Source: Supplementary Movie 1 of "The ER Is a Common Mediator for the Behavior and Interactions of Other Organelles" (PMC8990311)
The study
The authors use Arabidopsis lines with organelles labelled in different fluorescent colours and confocal time-lapse imaging of intact seedlings to examine how plastids, mitochondria, peroxisomes and the endoplasmic reticulum are arranged relative to each other, with and without stress.

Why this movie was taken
It is part of the baseline description of unstressed cells. It shows a single hypocotyl cell of a triple transgenic plant. Red (SFR2-mRFP) marks the plastid outer envelope membrane, including any thin tubular extensions of it; green (GFP-SKL) marks peroxisomes; yellow (YFP) marks mitochondria; blue is false-coloured chlorophyll autofluorescence, marking chloroplasts. The endoplasmic reticulum is not labelled. Single panel, about 135 frames covering about 270 s, roughly 2 s apart, played at 3 frames per second. No clock is printed. Scale bar 5 µm.

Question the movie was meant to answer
In an unstressed cell, how do mitochondria and peroxisomes move relative to chloroplasts, to plastid extensions and to each other, and how long do they stay close?

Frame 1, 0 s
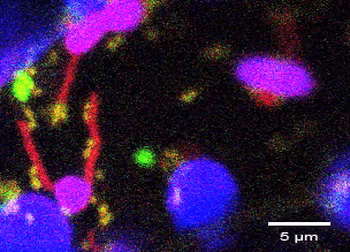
In this living hypocotyl cell, chloroplasts, mitochondria and peroxisomes share a thin layer of cytoplasm. The three exchange metabolites, most notably in photorespiration, so proximity could help. In plant cells, myosins on actin generally drive mitochondrial and peroxisomal movement, while plastids move more slowly. Plastids can also extend stromules, thin stroma-filled tubules bounded by envelope, which in other work align with ER tubules and the cytoskeleton [PMC10726010]. Neither ER nor cytoskeleton is labelled here, so any shared track must be inferred. The movie will test whether neighbours stay together or merely pass.

At the start, plastid extensions are already out. A small chloroplast about 3 µm across carries two, roughly 6–7 µm long, and SFR2-mRFP marks their envelope. A neighbouring chloroplast sends a third toward the space between them, and a mitochondrion or small cluster sits at its tip. Other mitochondria lie along both stromules of the small chloroplast. A lens-shaped chloroplast shows a short, broad envelope bulge and, opposite it, a faint extension that is probably out of focus. A large peroxisome signal, possibly two overlapping peroxisomes, has mitochondria against it beside a chlorophyll-bearing region; another peroxisome lies free, near a mitochondrion. Several large chlorophyll bodies show little SFR2-mRFP, perhaps because they belong to another cell layer or express it weakly. One optical section shows closeness, not tethering or exchange.

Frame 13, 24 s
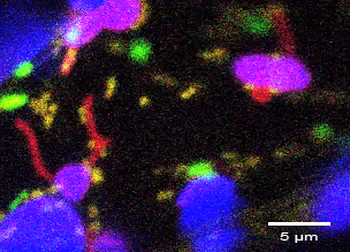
Mitochondria and peroxisomes are changing partners within seconds, while the plastids and most of their extensions hold position. This fits intermittent myosin-driven transport past slower plastids, though the motor is inferred. Of the two overlapping peroxisomes seen at first, one moves off with mitochondria against it by 4 s, passes one stromule of the small chloroplast and reaches the neighbouring chloroplast's extension by about 12–16 s; that grouping has broken up by 24 s. The other stays against the large chlorophyll-bearing region throughout, so not every peroxisome is in transit. Mitochondria clear from the first stromule, but one beside the distal part of the other is present throughout, so some contacts outlast others. Another peroxisome lies against a large chloroplast by 20–24 s.

The neighbour's extension shortens from about 4 to 2 µm, so stromules can retract even with organelles nearby. The small chloroplast's second stromule kinks and gains a side projection beside mitochondria, perhaps an incipient branch pulled along ER or the cytoskeleton. Small mitochondria sharpen into view on both flanks of the lens-shaped chloroplast's bulge from about 8 s, probably as focus improves.

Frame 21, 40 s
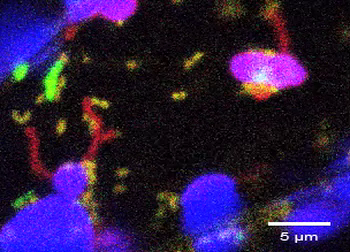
The small chloroplast's second stromule is now branched: the earlier side projection has lengthened to about 1.5 µm and persists, with mitochondria near it at several moments. A pull along ER could produce this, since stromule branching elsewhere follows ER tubules [PMC10726010], but ER is not labelled. One mitochondrion reaches this stromule's tip by 30 s and stays through 40 s, while the one along the distal shaft remains, traceable since the start, so mitochondria can stay at stromules for tens of seconds. The neighbour's extension, meanwhile, holds until about 34 s, then retracts to a stub by 38 s.

Peroxisome contacts vary more. The one on the large chloroplast slides off by 26 s and speeds away at about 1 µm/s. Another travels at roughly 0.8–1.1 µm/s to the lens-shaped chloroplast, touches it at 32 s, then slows sharply and creeps over its face, where it still overlaps the chlorophyll at 40 s. A third has stayed against the large chlorophyll-bearing region for 40 s. The peroxisome near the first stromule stays among shifting mitochondria, changes between oval and rod and is about 3 µm long at 40 s. It is probably stretching, though reorientation or two overlapping peroxisomes could look similar. Mitochondria remain on both flanks of the lens-shaped chloroplast's bulge.

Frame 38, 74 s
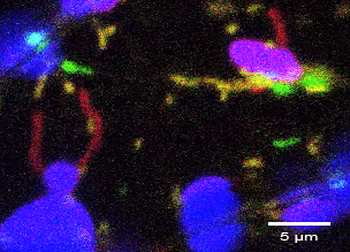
Cytoplasmic traffic now concentrates into a lane beside the lens-shaped chloroplast. From about 56 s, peroxisomes and mitochondria file toward it, probably along a shared actin bundle, the peroxisomes at about 0.8–1.6 µm/s if matched correctly. One peroxisome arrives from the opposite side at nearly 2 µm/s, reaches the bulge by 60 s and then appears to reverse with the stream. By 74 s both organelles crowd the chloroplast's underside and leading end, so shared transport could create proximity without tethering. The earlier peroxisome visitor had crossed this chloroplast's face and left its far end by 50 s, a contact of about 16 s.

The small chloroplast's second stromule loses its side branch by 46 s, then relaxes from a kink into a smooth curve, as if a local pull was released. A mitochondrion near its tip leaves between 62 and 68 s, whereas the one now at mid-shaft has been there since 0 s, if it is one organelle.

The rod-shaped peroxisome develops a tapered tail by 46 s, strengthening the case for real stretching, then overlaps arriving peroxisomes and draws away toward the neighbouring plastid by 70 s. The peroxisome parked at the large chlorophyll-bearing region stays until about 60 s, a minute-long association. Another thin, elongated peroxisome skirts a large chloroplast around 62 s without an obvious mitochondrial partner.

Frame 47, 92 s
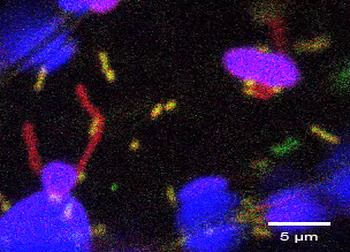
The traffic lane beside the lens-shaped chloroplast disperses, separating passers-by from longer-lasting neighbours. Its peroxisomes run on past the chloroplast's far end and are out of view by about 84 s, after only seconds beside the envelope, whereas small mitochondria remain on both flanks of the exposed bulge through 92 s, where they have been seen since about 8 s. A rod-shaped mitochondrion angles away from the bulge at 84–86 s and separates by 88 s. Shared transport probably brought many of these organelles together, while the residents may be held locally or simply be stalled.

A tapered peroxisome, not clearly the earlier rod, departs alone from the large chloroplast's edge past the second stromule's tip. It slows to about 0.5 µm/s, then speeds up to about 1.3 µm/s. Its narrow end points in the direction of travel and the body rounds up by 84 s, as if pulled from the front, so its elongation is reversible. The elongated peroxisome near the large chloroplasts merely pivots without advancing.

The mid-shaft mitochondrion persists, extending that contact to about 92 s if it is one organelle. The stromule bends sharply again beside it, perhaps at a shared ER or actin anchor. The first stromule shortens slightly, from about 4.7 to 4 µm.

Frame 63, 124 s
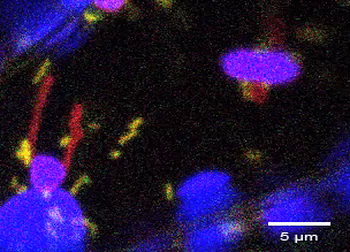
The small chloroplast itself is briefly displaced as its first stromule extends. That stromule grows from about 4 to 6 µm between 92 and 98 s, roughly 0.4 µm/s, and its tip meets a mitochondrion already waiting beyond it. From 94 to 106 s the body shifts about 1.3 µm in the same direction while the large chloroplast below stays in place, then falls back by 114 s. This looks like elastic tension through the envelope, though flow could also push the body. In other work stromules extended along microtubules at about 0.15 µm/s and anchored on actin [PMC5815851]; the faster growth here may involve ER or motor-driven pulling. The second stromule instead straightens and shortens from about 7 to 5 µm, with a new kink beside its mid-shaft mitochondrion, so length is probably set locally. That contact has now lasted about 124 s, if it is one organelle.

Mitochondria stream along the extended first stromule and crowd its shaft and tip at 114 s, then clear most of the shaft by 118 s; a cluster remains at its base. A large peroxisome descends the same lane, speeding from about 0.2 to 0.6 µm/s, without lasting contact. A small peroxisome instead settles beside a mitochondrion near the second stromule's base from about 106 s. At the lens-shaped chloroplast, both bulge flanks still carry mitochondria, one signal dimmer than the other.

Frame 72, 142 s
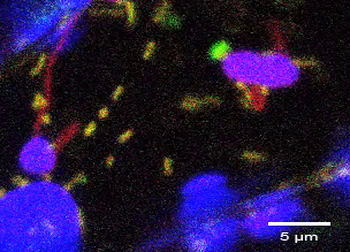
The small chloroplast is now moving in the direction of its growing first stromule, as if tension on the tubule reaches the plastid body. Stromule-directed chloroplast movement is known from other epidermal cells [PMC5815851]. The stromule lengthens from about 6.5 to at least 12 µm by 138 s, its tip advancing at roughly 0.3–0.8 µm/s; it thins and runs alongside the large chloroplast ahead until it leaves the field. Its far end could also include the neighbouring plastid's extension. From 130 s the body shifts a little over 1 µm the same way, opening a gap behind it. The tip grows past the mitochondrion waiting there, which barely moves, so that mitochondrion is not towing it; a pull along ER, actin or microtubules is more likely.

The second stromule retracts to about 2.5 µm and loses its kink. Its mid-shaft mitochondrion slides to the base by 126 s and leaves by 140 s, ending a shaft contact of about two minutes if it is one organelle. The basal mitochondrial cluster spreads over the chloroplast, then climbs the first stromule. The small peroxisome and its mitochondrion stay put as the chloroplast moves away, so they are not held by it. Another peroxisome reaches the lens-shaped chloroplast by 142 s, and mitochondria still flank both sides of its bulge.

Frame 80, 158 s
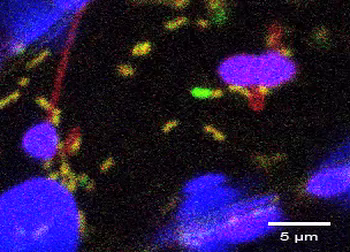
The small chloroplast keeps moving toward its long stromule, about another 1.2 µm, while that tubule straightens after a brief bend near 150 s. This fits tension on the envelope, though cytoplasmic flow or a motor acting on the body could also contribute. Two mitochondria beside the stromule barely move as the chloroplast closes to their level, so they are probably held on ER or actin rather than carried by the plastid. The second stromule shortens to under 2 µm and broadens. Its tip receives changing mitochondria from 144 s, some arriving in file, while others gather near the stationary small peroxisome between the chloroplasts. By 158 s its base is indistinct, which could be a narrow or out-of-plane neck rather than detachment.

The peroxisome at the lens-shaped chloroplast rounds one end, crosses the face at about 1.4 µm/s and leaves as a rod by 156 s, after roughly 10 s. A mitochondrion abuts its rear and shifts with it by 158 s, but shared flow could explain this. Mitochondria still flank the bulge.

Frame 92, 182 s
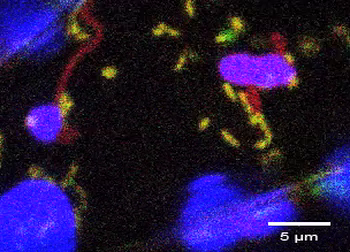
The small chloroplast's advance no longer depends on a taut stromule. The long tubule stays straight until 166 s, then curves from 170 s and kinks sharply beside the large chloroplast, yet the body covers most of its further 1.5 µm in this phase. This weakens the earlier tension reading: cytoplasmic flow or motors on the body probably contribute, while ER or actin may pull the tubule sideways. A plump mitochondrion at its base advances with the chloroplast from 174 s, unlike the earlier bystanders. The second stromule is visibly attached again, so it had not detached. The mitochondria behind disperse.

The peroxisome leaving the lens-shaped chloroplast hesitates, then covers about 5 µm between 160 and 166 s, up to about 1 µm/s, a mitochondrion close behind it, and slows among others by 170 s. This fits a shared track or transient link. At that chloroplast's bulge, the mitochondrion that had held one flank for about 150 s, if it is one organelle, is gone by 164 s, and those on the other flank peel off by 176 s, leaving the envelope almost bare. Mitochondria return at once: by 178–182 s they form a curved file along the bulge and past its tip, probably following unlabelled ER or actin. Another peroxisome appears nearby between two mitochondria.

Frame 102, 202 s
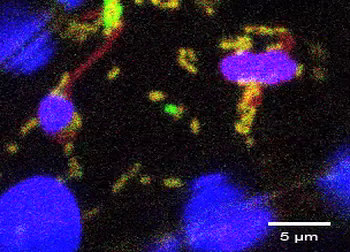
Mitochondria now hold a standing association with the lens-shaped chloroplast's envelope bulge, although its arrangement keeps changing. The bulge stays about 2 µm long while the file at its tip folds into a clump, spreads, then becomes a straight column by 202 s, covering the bulge and reaching beyond it. Some mitochondria join or peel away along its flank, so the group outlasts some members. Local ER or actin probably retains them, though direct tethering is possible.

The nearby peroxisome is only a visitor. It reaches the chloroplast's end with mitochondria at 188 s, has left by 192 s at roughly 0.7–0.8 µm/s, stalls alone, and meets another mitochondrion by 202 s.

The small chloroplast advances another 1 µm or so. Its long stromule hooks at the far end from 192 s, with mitochondria in the bend; the shaft is straight by 202 s, when a large peroxisome abuts that bend. The plump mitochondrion leaves the stromule base by about 188 s, so its shared movement did not mean lasting attachment.

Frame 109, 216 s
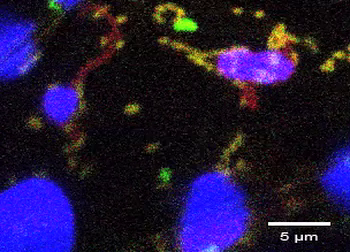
The "standing" mitochondrial association at the lens-shaped chloroplast breaks up, arguing against stable tethering to the bulge. The column holds until 208 s, loosens at 212 s, and by 216 s the bulge is nearly bare but still about 2 µm long, so it does not need them to keep its shape. Some mitochondria seem to move to the chloroplast's end; others probably become the file that appears at 214 s on the large chloroplast opposite.

Mitochondria also converge on the long stromule's bend by 206–208 s. A thread, one stretched mitochondrion or several in line, then reaches from there to the lens-shaped chloroplast at 212–214 s, suggesting that an unlabelled track links the two plastids. A small mitochondrion appears to climb the stromule as the shaft turns wavy, implying slack while the chloroplast advances roughly another 1 µm.

The large peroxisome leaves the bend slowly, then moves at about 1 µm/s past a curled mitochondrion. The small one covers 3 µm by 204 s, still paired, then stalls and loses its close partner after 208 s.

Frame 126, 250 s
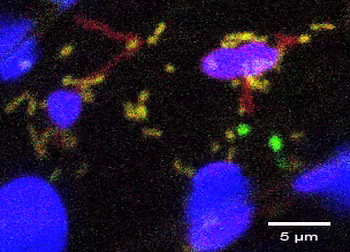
The small chloroplast's long stromule forks, then remodels toward a simple bend, as though one point were anchored while the tubule slid toward it. A side branch appears at about 222 s and is roughly 2 µm long from 224 s. Its tip stays within about 1 µm through 246 s while the junction then shifts outward; by 250 s a sharp apex lies near the former tip, though a mitochondrion covers it and could hide a short remnant of the branch. Sliding junctions are known from ER tubules, so unlabelled ER may guide this, though branch retraction plus separate bending would look similar. The chloroplast body has almost stopped advancing, so tubule remodelling and body movement can be uncoupled. Mitochondria align along the shaft at 238–244 s, and some lie at its base by 250 s.

Mitochondria repopulate the lens-shaped chloroplast's bulge by 228–232 s and remain at its base, so this site loses and regains partners. The bulge narrows and reaches almost 3 µm.

The small peroxisome touches a large chloroplast at 222–228 s, leaves at about 0.6 µm/s, then slows near the bulge without touching it. The large one passes the lens-shaped chloroplast at up to about 1.7 µm/s, slowing to about 0.7 µm/s beside it, and leaves the field. A different large peroxisome appears nearby at 248–250 s.

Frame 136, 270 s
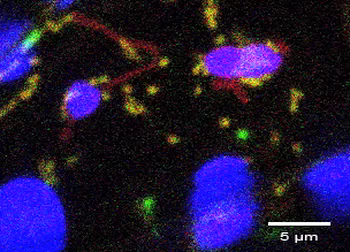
The small chloroplast resumes moving, about 1.6 µm, now toward the bend in its long stromule, and that tubule is forked again by 252 s. By 254 s a branch 2.5–3 µm long extends past the earlier apex, tipped by a mitochondrion. It outlasts that mitochondrion's departure by 256 s, reaches about 3.5 µm, then shortens as the junction shifts outward until one apex remains at 266 s. The simple bend at 250 s was therefore brief. Junction sliding along ER plus branch retraction could explain this, though neither ER nor the cytoskeleton is labelled.

The lens-shaped chloroplast's bulge tilts, broadens at its base and shortens, while mitochondria shift from its flank to the chloroplast's underside.

The newly arrived large peroxisome brushes the small one at 254 s, then separates, briefly reversing and alternating bursts of about 1–2 µm/s with slow spells, as intermittent motor transport would. The small one stays almost fixed, even after its mitochondrial neighbours leave by 260 s. Another peroxisome passes the long stromule's far end and stretches along a large chloroplast, mitochondria behind it.

Over the movie, many contacts last seconds, but several exceed a minute and a few mitochondria stay about two; none demonstrates tethering.

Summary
In this unstressed cell, plastids are slow, reshaping platforms among faster mitochondria and peroxisomes, whose stop-and-go runs (about 0.6–2 µm/s for peroxisomes) fit myosin transport on actin, inferred here; mean organelle speeds of 0.6–1.5 µm/s are reported in tobacco leaf [PMC4591342]. Stromules were present at 0 s and remodelled independently. The small chloroplast's second stromule branched by 40 s, lost the branch by 46 s and retracted to about 2.5 µm by 142 s, while its first lengthened from about 4 µm at 92 s to at least 12 µm by 138 s. The chloroplast body shifted about 1.3 µm toward that stromule at 94–106 s and fell back by 114 s; from 130 s it moved steadily, for a net shift of about 6.5 µm by 270 s. The long stromule slackened from 170 s and forked between about 222 and 266 s, with a brief near-single apex at 250 s.

At the lens-shaped chloroplast, mitochondria and peroxisomes converged along a shared lane (56–74 s), and the peroxisomes were gone by 84 s. Mitochondria flanked its bulge from about 8 s, left it almost bare at 174–176 s, formed a column by 202 s, left again by 216 s and returned by 228–232 s. Unlabelled ER and cytoskeleton probably organise these routes.

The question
Partly answered. Mitochondria and peroxisomes move independently, sometimes in shared files, pausing at chloroplast bodies and stromules before moving on. Peroxisome contacts with chloroplasts range from seconds, through about 16 s (32–48 s) and 12 s (142–154 s) at the lens-shaped chloroplast, to about a minute for one parked beside a large chlorophyll-bearing region (0–60 s). Mitochondria often stay longer: one remained on a stromule shaft for about 124 s and one on the bulge's flank for about 150 s (8–162 s), if each was one organelle. Peroxisome–mitochondrion pairs usually last seconds to tens of seconds, but one small peroxisome stayed beside mitochondria near the small chloroplast's starting site from about 106 s to at least 194 s, and peroxisomes also travel alone. The 74 and 202 s frames show clustering; 216 s shows it dissolving. A single optical section, 2 s sampling and uncertain identities limit durations, and proximity shows neither tethering nor metabolite exchange.

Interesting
First, the long stromule's fork collapsed toward a single apex twice (about 246–250 s, briefly, and 258–266 s), as if a junction slid along a guide. The remodelling is clear; ER guidance is moderately likely, and branch retraction plus bending could mimic it. An ER marker with fast 3D imaging would test this, with actin and microtubule disruption separating the influences.

Second, the small chloroplast lurched with its stromule's growth (94–106 s) and sprang back, then advanced both while the stromule was straight (142–166 s) and after it curved (from 170 s). Stromule-directed chloroplast movement with actin anchoring is known [PMC5815851], but tension cannot readily explain all the movement here, though slack could partly reflect tubule outside the plane. I am moderately confident; laser-cutting the stromule while imaging actin and flow would test its contribution.

Third, peroxisomes changed shape reversibly: one became a tapered rod (40–46 s), and another, compact at 70 s, departed with a narrow leading end at 74 s and rounded by 84 s. Pulling from the front is plausible for the second, but reorientation could contribute. Volumetric imaging with actin and ER markers, plus myosin inhibition, could distinguish them.

